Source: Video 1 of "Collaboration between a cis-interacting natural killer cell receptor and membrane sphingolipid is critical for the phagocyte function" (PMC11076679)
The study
The authors ask what Ly49Q, a natural killer receptor family member found on macrophages rather than NK cells and encoded by the gene Klra17, does in macrophages. They compare peritoneal macrophages from mice with and without the gene, mainly in the uptake of antibody-coated beads and bacteria.

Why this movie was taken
It is the normal (Klra17+/+) half of a pair; the companion movie shows Klra17-/- cells. The cells are peritoneal macrophages on a glass-bottom dish, stimulated with the phorbol ester PMA, which mimics activation of PKC downstream of the Fc-gamma receptor. Single phase-contrast panel, no fluorescent marker, no printed clock or scale bar. It was taken on a Keyence BZ-X710 microscope with a 60x objective. There are 60 frames; the frame interval and the time of PMA addition relative to the first frame are not stated. The file was matched to this movie by its number and caption; no label in the frames confirms the genotype.

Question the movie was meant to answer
How do the shape and edges of normal macrophages behave over time under PMA stimulation?

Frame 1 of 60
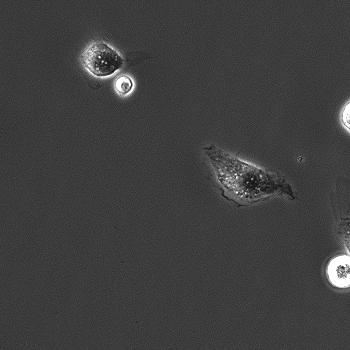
Macrophages from the peritoneal cavity grip glass through integrins and use cortical actin to push out thin lamellipodia and ruffles, while myosin contraction pulls edges back. This same machinery wraps membrane around antibody-coated targets when Fc-gamma receptors signal. PMA bypasses the receptor by mimicking diacylglycerol and activating PKC directly, so the movie asks how normal cells (Klra17+/+, by the caption) remodel their edges when that downstream step is driven. Ly49Q itself is not visible here; phase contrast reports only cell thickness, shape and refractile contents.

The cells are in mixed states of adhesion. The central macrophage is well spread and elongated, drawn out to two tapered ends that are probably anchored, with a thin, dark-rimmed margin along one flank that looks like a lamella or ruffle. Its bright granules, probably vesicles, lysosomes or lipid droplets, crowd the thicker cell body. The macrophage in the close-up is more compact and thicker, as its halo shows, though faint streaks beyond its narrow end suggest thin membrane or retraction fibres. The small, round, refractile cell beside it is barely spread and could be a lymphocyte or a poorly attached cell. Since the time of PMA addition is unknown, this is not necessarily an unstimulated baseline.

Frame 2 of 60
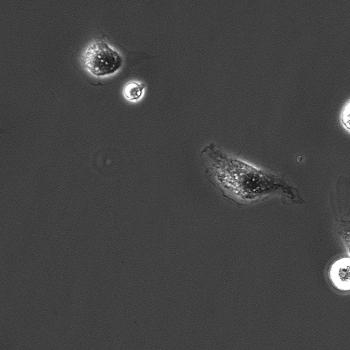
The central macrophage is remodelling its edges while its body stays put, so protrusion is local and not yet carrying the cell forward. Both tapered ends now bear thin, uneven, dark-edged membrane: one has broadened into a small fan, and the opposite tip reaches further out. This corrects my reading of the ends as mainly anchors, since they are also protrusive. Along the flank, the sharp dark rim has faded and a faint margin appears nearer the broadened end, so the ruffle has probably flattened or folded back there while membrane pushes out elsewhere. Branched actin growth driven by Rac and Arp2/3 is the likely engine, though one interval cannot separate PMA-driven ruffling from ordinary activity.

The compact macrophage blunts its narrow end slightly but does not spread. Its small round neighbour has moved away and now shows a pointed projection; it may be crawling, or simply drifting because it is loosely attached.

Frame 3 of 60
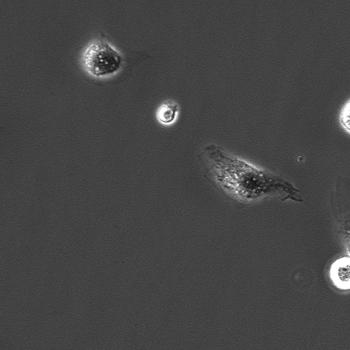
The central macrophage keeps reshaping its edges without a net advance, so protrusion and withdrawal are roughly balanced. One tapered end has reorganised into a fork of two dark-edged prongs, yet its tip reaches no further than before. At the opposite end the sharp, dark fold has softened into a blunter margin, and the thin, dark-edged membrane along the lower flank has faded. These edges probably rise, then flatten or fold back as actin assembles and turns over locally; a small focus shift could exaggerate the fading. The granule-rich body stays put, presumably held by integrin adhesions.

The compact macrophage likewise loses a faint dark fold beneath its body, while the streaks beyond its narrow side persist, which suits thin membrane or fibres attached to the glass.

The small round cell has travelled more than its own diameter, still rounded and not in the direction of its projection. That favours drift of a loosely attached cell over crawling, although the unknown interval leaves its speed uncertain.

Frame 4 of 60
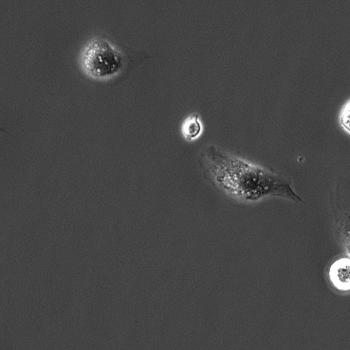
The central macrophage has folded its forked end into a single taper: the two prongs now lie together as closely spaced dark lines, with their tip still where it was. The tip is therefore probably held by adhesions while the membrane around it is pulled in or folded together. Actin turnover with local myosin contraction could do this within one interval. Thin membrane beside the base of the taper looks broader, so withdrawal and spreading continue side by side. The opposite end fades further, but granules in both macrophages also look softer, so a focus shift may exaggerate that loss.

The compact macrophage stays in place and its outline rounds slightly, with a thin streak still attached beyond it.

The small round cell again moves about its own diameter, now approaching the central macrophage. It has lengthened, and a dark fold lies on its leading side. This weakens my preference for drift: polarised crawling is plausible again, although a loosely attached cell could still be carried by flow. No contact is visible yet.

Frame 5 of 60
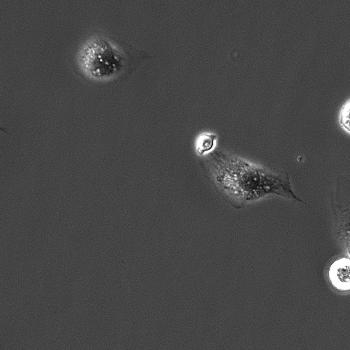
The small round cell has reached the central macrophage's broadened end, and their edges now meet or overlap. It has again moved about its own diameter and keeps a dark fold on the side facing the macrophage. A persistent front makes polarised crawling more likely than drift, though flow is still possible. Phase contrast cannot show whether the membranes adhere or one lies over the other, and no cup of macrophage membrane rises around the small cell, so there is no sign of engulfment.

The macrophage keeps remodelling at several sites while its body stays in place. A small dark-edged fold has appeared on its lower flank, probably a new actin-driven ruffle. At the far end, the paired lines have merged into one thin taper whose tip holds its position, with a thin, angular margin beside its base. This supports an anchored tip with membrane gathering around it. Because the flank fold lies away from the small cell, contact is unlikely to be its direct trigger.

The compact macrophage stays in place but is starting to flatten. Its halo, which reports thickness, has dimmed by about a fifth since frame 2, whereas an unspread round cell keeps its full bright halo, so a change of focus alone is unlikely to explain it.

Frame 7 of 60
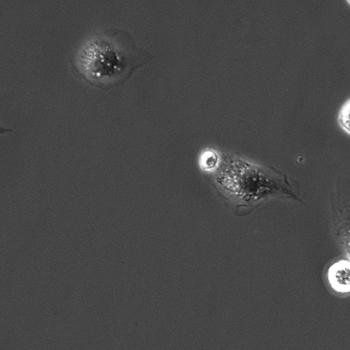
Both macrophages are now pushing out thin membrane. The compact one, already flattening, begins to spread visibly: a dark-edged lamella appears around much of its thick body, and the faint streak beside it becomes part of a broad, pointed sheet. Its granules stay in place and its halo keeps dimming while unspread cells keep theirs, which suits a thinning cell better than a focus shift. Branched actin growth onto new integrin contacts probably drives this. Simultaneous activity in two separate cells would fit PKC activation by PMA, but the timing of addition is unknown.

On the central macrophage, the flank ruffle sharpens into a dark line, then a thin rounded sheet extends beyond it, so here a ruffle gives way to outward spreading. The taper's base follows a similar course, while its tip stays nearly fixed.

The small cell moves further over the macrophage's broadened end, more slowly than before, and rounds up, losing its dark front fold. It remains bright and no cup is visible, so engulfment is not evident.

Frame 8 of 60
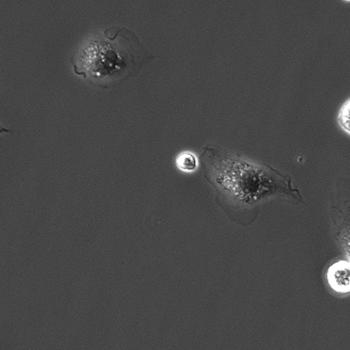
The macrophages are extending thin sheets and folding their edges back into ruffles at the same time, at different sites on one cell. On the central macrophage, the small flank protrusion has grown into a broad, rounded lamella, so faint that it must be very thin and flat. Beside the taper, the sheet's margin has instead become a dark, kinked line running toward the tip. Ruffling can therefore follow spreading as well as precede it, probably where new membrane fails to stay attached and is swept back by actin flow and myosin.

The compact macrophage raises sharp, curled ruffles on nearly opposite margins, while its pointed sheet fades and the lamella beside it becomes rounder. Its activity is not confined to one front, which fits cell-wide PKC activation, though it does not prove it.

The small cell separates from the macrophage, still round and bright, so the contact was transient and did not lead to engulfment. The end it leaves bears thin membrane with a dark fold. Whether the small cell crawled or drifted away remains unclear.

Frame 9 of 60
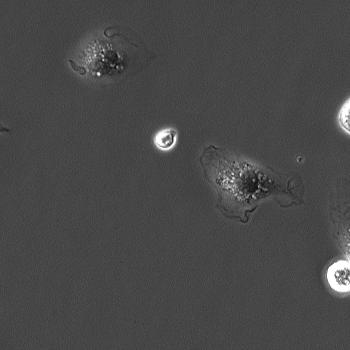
The central macrophage now switches between spreading and ruffling at separate sites. Its thin flank lamella has stopped advancing, and its rim has turned into a sharp, kinked fold, drawn in slightly on the side nearer the taper. The taper does the reverse: its kinked ruffle gives way to thin sheets fanning out on both sides of a nearly stationary tip. Actin assembly probably spreads membrane wherever adhesions hold, while inward actin flow and myosin fold it where they fail. The broadened end also pushes out slightly behind a crisper rim. The granule-rich body stays in place, so this is edge turnover rather than migration.

The compact macrophage's opposite ruffles lengthen into curled flaps, one reaching further outward, so they persist beyond one interval.

The small cell moves off by more than its own diameter, back toward the side it came from. Its dark fold does not face forward, which weakens polarised crawling, but the reversal also argues against a steady one-way current.

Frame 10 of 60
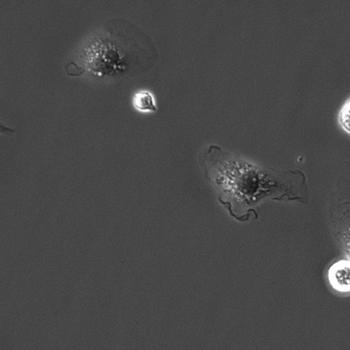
The two macrophages swap edge states, which suggests that ruffling and spreading are phases of one cycle at each site. On the compact macrophage, the long curled ruffle disappears and a smooth, very thin rounded lamella reaches further out in its place, probably because membrane settles onto new adhesions as actin keeps assembling. Its opposite ruffle opens into a rounded, thin-rimmed flap. On the central macrophage, the flank lamella instead gathers into a continuous wavy ruffle, drawn in slightly at one side, while the taper's sheet pushes out a little further and folds along parts of its margin. Because neighbouring sites are in different phases, local adhesion and actin flow probably set the timing, even if PKC is active cell-wide. Both granule-rich bodies stay put.

The small cell moves about two diameters toward the compact macrophage, without visible contact, trailing a pointed tail. This resembles the uropod of a crawling leukocyte, so my frame 3 argument for drift was weak: a projection can mark the rear. A tether dragged by flow remains possible.

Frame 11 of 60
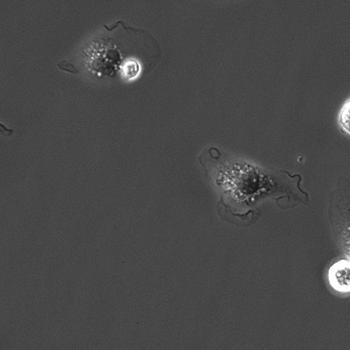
The central macrophage closes a curved ruffle into a small ring at its broadened end, probably a circular ruffle or macropinocytic cup. In other macrophages PMA promotes such cups, using actin machinery that overlaps with phagocytosis, but no sealed vesicle is visible yet. On its flank, a thin lamella now extends beyond the wavy ruffle, part of which remains inside the new edge. A site can therefore start a new protrusion before the previous fold disappears, so my one-cycle picture in frame 10 was too simple. At the taper, the outer margin folds into a sharp, kinked ruffle while a fold along the side opens into a loop.

The compact macrophage's lamella keeps its reach but gathers a kinked ruffle along one stretch; its opposite flap narrows into a pointed fold.

The small cell now lies over that lamella beside the granule-rich body, rounded and without its tail. Its brightness and the absence of a surrounding cup suggest that it rests on top rather than being engulfed.

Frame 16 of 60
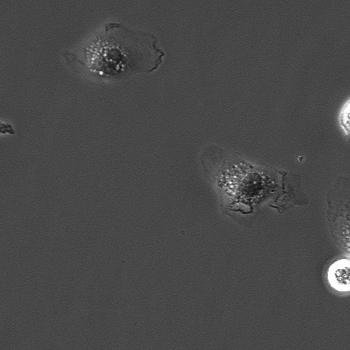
The central macrophage is carrying its ruffles inward from the edge while the thin sheets beneath stay spread. On the flank, the lamella's rim rises into a continuous fold at full reach, then moves back until it lies against the granule-rich body, leaving faint membrane outside it. By frame 16 a bright pocket has opened between this fold and the body, as if fluid is being enclosed there. The taper's folds follow the same path around a nearly fixed tip. This suggests dorsal ruffles swept back by actin flow, probably with myosin's help, over a still-attached sheet, so a ruffle need not mean that the edge has retracted.

The ring at the broadened end contracts around a brighter centre, drifts inward and disappears, leaving a smooth lamella. That strengthens the case for a macropinocytic cup, although it could have collapsed without sealing.

On the compact macrophage, a long marginal ruffle fades and a new kinked one forms further around the lamella, while the opposite flap subsides. The small cell crosses to the lamella's far margin and then leaves view, confirming that it was not engulfed.

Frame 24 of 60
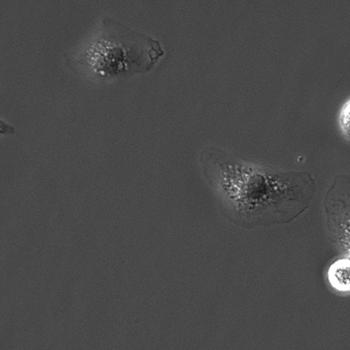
The central macrophage turns its folded taper into a broad, continuous lamella, so spreading now outpaces ruffling on that side. A rounded thin sheet grows out beside the taper, its rim rises into a wavy ruffle at near-full reach, then the fold fades as membrane extends further and joins the flank. The once-fixed tip is absorbed into the new margin. Actin assembly with new integrin adhesions probably drives this. Another taper fold is swept in toward the nucleus, and bright granules then lie along its path. They may be older vesicles moving into the lamella or new endocytic vesicles left by the fold. The nucleus shifts slightly the same way.

The flank fold beside the body closes around the bright pocket, which compacts, divides into two, shrinks and vanishes. This looks like a fluid-filled macropinocytic vacuole, or a cup losing its fluid; sealing remains unproven.

The compact macrophage keeps its reach, but its ruffles elsewhere fade while one corner gathers closed, mesh-like folds. The straighter edges leading to that corner suggest tension between anchored points. Its ruffling is now more local, unlike the opposing ruffles of frame 8.

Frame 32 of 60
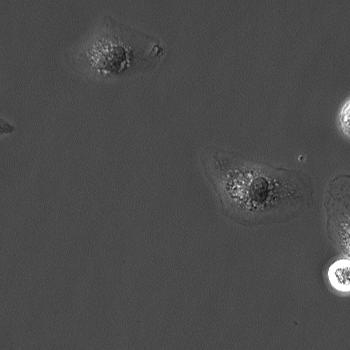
The central macrophage has stopped gaining ground and is now turning over the edge of a spread-out cell. Ruffles appear and fade in turn along the taper-side rim, the lower flank and then the opposite flank, yet the outline is only slightly drawn in beside the old taper. Actin assembly and inward flow are probably near balance, with adhesions holding the sheet. Some granules move into the lamella at the broadened end; most then gather back near the nucleus, leaving a small cluster behind. This suggests transport along microtubules, or cytoplasm shifting within the flattened cell.

The compact macrophage's mesh-like corner opens into a kinked marginal ruffle, shifts inward as a straighter fold, then closes into a tight ring around a brighter centre. This repeats the likely macropinocytic cup in the other cell; sealing is still unproven.

A small round cell, perhaps the earlier one, travels about three diameters per interval on a nearly straight course. It passes from one side of the compact macrophage to the other within one interval, probably over it, then leaves view without visible engulfment. Such speed without spreading favours drift, on a heading like that of the small cell in frames 8 to 12.

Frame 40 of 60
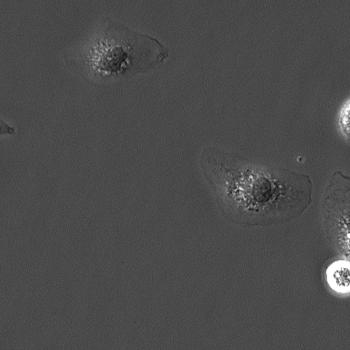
The central macrophage is renewing ruffles along a margin that neither advances nor retreats. Its taper-side rim folds, flattens and folds again, ending as a kinked dark ruffle at almost the same reach, while the opposite flank's fold fades. Local actin assembly probably lifts the membrane repeatedly, with adhesions holding the sheet in place. The small granule cluster at the broadened end disperses, and the nucleus creeps only slightly toward the old taper side.

The compact macrophage keeps its ring closed around a bright centre for two more frames, moves it slightly inward and shrinks it to a faint loop, which is gone by frame 37. A separate fold flares at the margin outside it, closes into a new narrow loop at the corner, and gives way to a long curved ruffle. The first ring's contraction and loss match the ring in the central cell, so a macropinocytic cup remains likely; collapse without sealing would look similar. In macrophages, circular ruffles close into vesicles that move inward [PMC4310286]. A partly visible spread macrophage also raises its rounded edge into a kinked peak, so ruffling is not limited to two cells.

A small round cell moves about two to four diameters per interval, passes close to another cell's tip and leaves view without visible engulfment, again favouring drift.

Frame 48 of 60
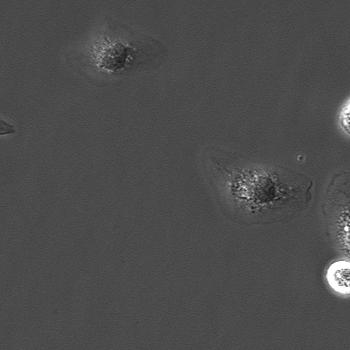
The macrophages keep cycling their ruffles over sheets that hold their reach, and in the central cell the ruffling narrows to one stretch of edge. Its long taper-side fold smooths into an even rim and flattens. A shorter kinked fold then rises mid-rim, flattens again and returns at nearly the same place. This repeated return suggests a persistent local site of actin assembly, with adhesions limiting retraction; PMA alone would not supply that position, since it should reach the whole cell.

The same cell stretches its granules from around the nucleus into a wedge pointing at this site, with a thinner line toward the broadened end, while the nucleus hardly shifts. Vesicle transport along microtubules is a likely cause, though cytoplasm flowing into the lamella would look similar.

The compact macrophage also returns to a favoured site. Its curved ruffle gives way to a narrow loop at the same corner, rises again along the adjoining edge, then fades into a smooth lamella without clear retraction. This loop gains no bright centre and does not move inward, so there is no sign of uptake here. The neighbouring spread macrophage relaxes its kinked peak into a rounded rim and refolds it briefly, while the bright round cells beside it stay unspread.

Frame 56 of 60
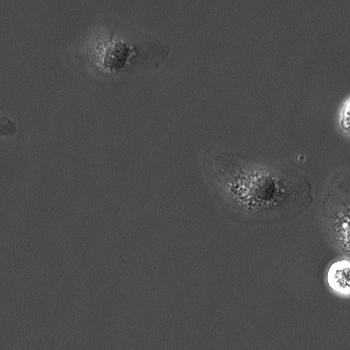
The macrophages keep their spread area while ruffling quietens, so adhesion seems to outlast each burst of edge folding. The central cell's kinked ruffle shrinks and flattens into a smooth rim with almost no loss of reach; a weaker fold then returns close by, slightly lower along the same margin. This again supports a persistent local site of actin assembly. Some of the apparent weakening may be softer focus, as rims fade in several cells.

The wedge of granules outlasts the ruffle at first, then shortens as most granules gather back around a nearly fixed nucleus; the line toward the broadened end also breaks up. Inward transport along microtubules or cytoplasmic flow could do this. Because the fold returns without the wedge, the granules probably do not set the ruffling site, so I would not infer targeted delivery from the alignment in frame 48.

The compact macrophage raises only small, faint folds at its corner, and its neighbour briefly folds its rim and flattens it again. A partly visible cell blunts its pointed edge into a rounded lobe.

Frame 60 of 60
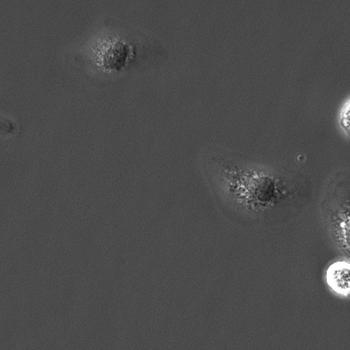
The central macrophage lets its last recorded ruffle subside while its thin sheet stays spread. The kinked fold on its taper-side rim straightens, leaves a small fold lower on the same margin, then flattens into a faint rounded edge at nearly the same reach. The fold weakens while granules are still sharp, so it probably settles as local actin assembly slows and adhesions keep the membrane down; softer focus may explain why the rim almost vanishes at the end. Granules and nucleus barely move.

The compact macrophage's faint corner folds also fade, but the partly visible cell opposite gathers its rounded lobe into a small dark fold with faint membrane outside it, so edge remodelling has not ceased everywhere.

Overall, these cells repeatedly fold and spread local stretches of edge with little net migration: over the movie the central cell's nucleus advanced by less than its own diameter toward the new lamella. That fits PKC-driven actin remodelling, but without a pre-PMA baseline this movie alone cannot show PMA dependence or Ly49Q's role, and the late quietening may reflect fading stimulation or imaging stress.

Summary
Macrophages push out thin membrane by assembling branched actin, hold it to glass through integrins, and fold it back where actin flow and myosin overcome adhesion. PMA should drive this by activating PKC directly, although none of these molecules is labelled. Times are frame numbers because the interval is unknown.

In frames 1–5 the central macrophage was elongated and remodelled its tapered ends, while the compact one was thick but already starting to flatten. By frame 7 both were extending lamellae. Through frames 8–16 they spread and ruffled at different sites, and some folds moved inward over sheets that stayed extended. By frame 24 the central cell had turned its taper into a broad lamella, and its nucleus crept toward that side by less than its own diameter. From frames 32 to 48 ruffles rose and flattened with little change in reach, later mostly at one site in each cell. By frames 56–60 ruffling had quietened, though softer focus may exaggerate this. No small round cell was visibly engulfed.

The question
This movie answers it partly. Its macrophages change from compact or tapered shapes to broad, thin sheets (frames 1, 10, 24 and 32), while their edges repeatedly ruffle, flatten and refold (frames 7–16 and 40–56). Spread area largely persists as ruffling declines (frame 60), so adhesion appears to outlast ruffling.

In the companion Klra17-/- movie, two cells also flatten and spread thin sheets, but with smoother rims. During frames 1–24 the two normal cells raised roughly two to eight times more new dark edge per interval; by frames 49–60 there was no consistent difference. Ly49Q therefore seems to matter more for early ruffling than for spreading, but two cells per genotype that began in different shapes cannot establish this.

PMA dependence is unresolved: the addition time is unknown and there is no untreated control. Continued settling on glass could also produce spreading, which occurs in both genotypes. There is no time scale or label confirming genotype, and replicate measurements are needed.

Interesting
1. Each main macrophage returns to a favoured ruffling site: one stretch of margin in the central cell (frames 40–56) and one corner of the compact cell (frames 24–46). A lasting local site of Rac activity or adhesion could select it. I am fairly confident of the recurrence, but not its cause. Rac biosensor, F-actin and paxillin imaging could test this.

2. The central cell's granules form a wedge toward its site, then gather back around the nucleus, and the ruffle returns without the wedge (frames 48–56). Microtubule transport or cytoplasmic flow could explain this. I am confident of the movement but unsure of the mechanism. Tracking labelled lysosomes and microtubules, with and without nocodazole, could separate them.

3. Ring-like ruffles in both cells contract around a brighter centre, move slightly inward and disappear (frames 11–16 and 30–37), and a swept-in flank fold encloses a bright pocket that divides and vanishes (frames 16–20). PMA induces macropinocytosis in other macrophages through PKC [PMC4310286], so these may be macropinocytic cups. Later loops at the compact cell's corner (frames 37–43) show no inward movement. I have moderate confidence in cup formation and low confidence in sealing. Fluorescent dextran, a membrane marker and volumetric imaging would test uptake directly.

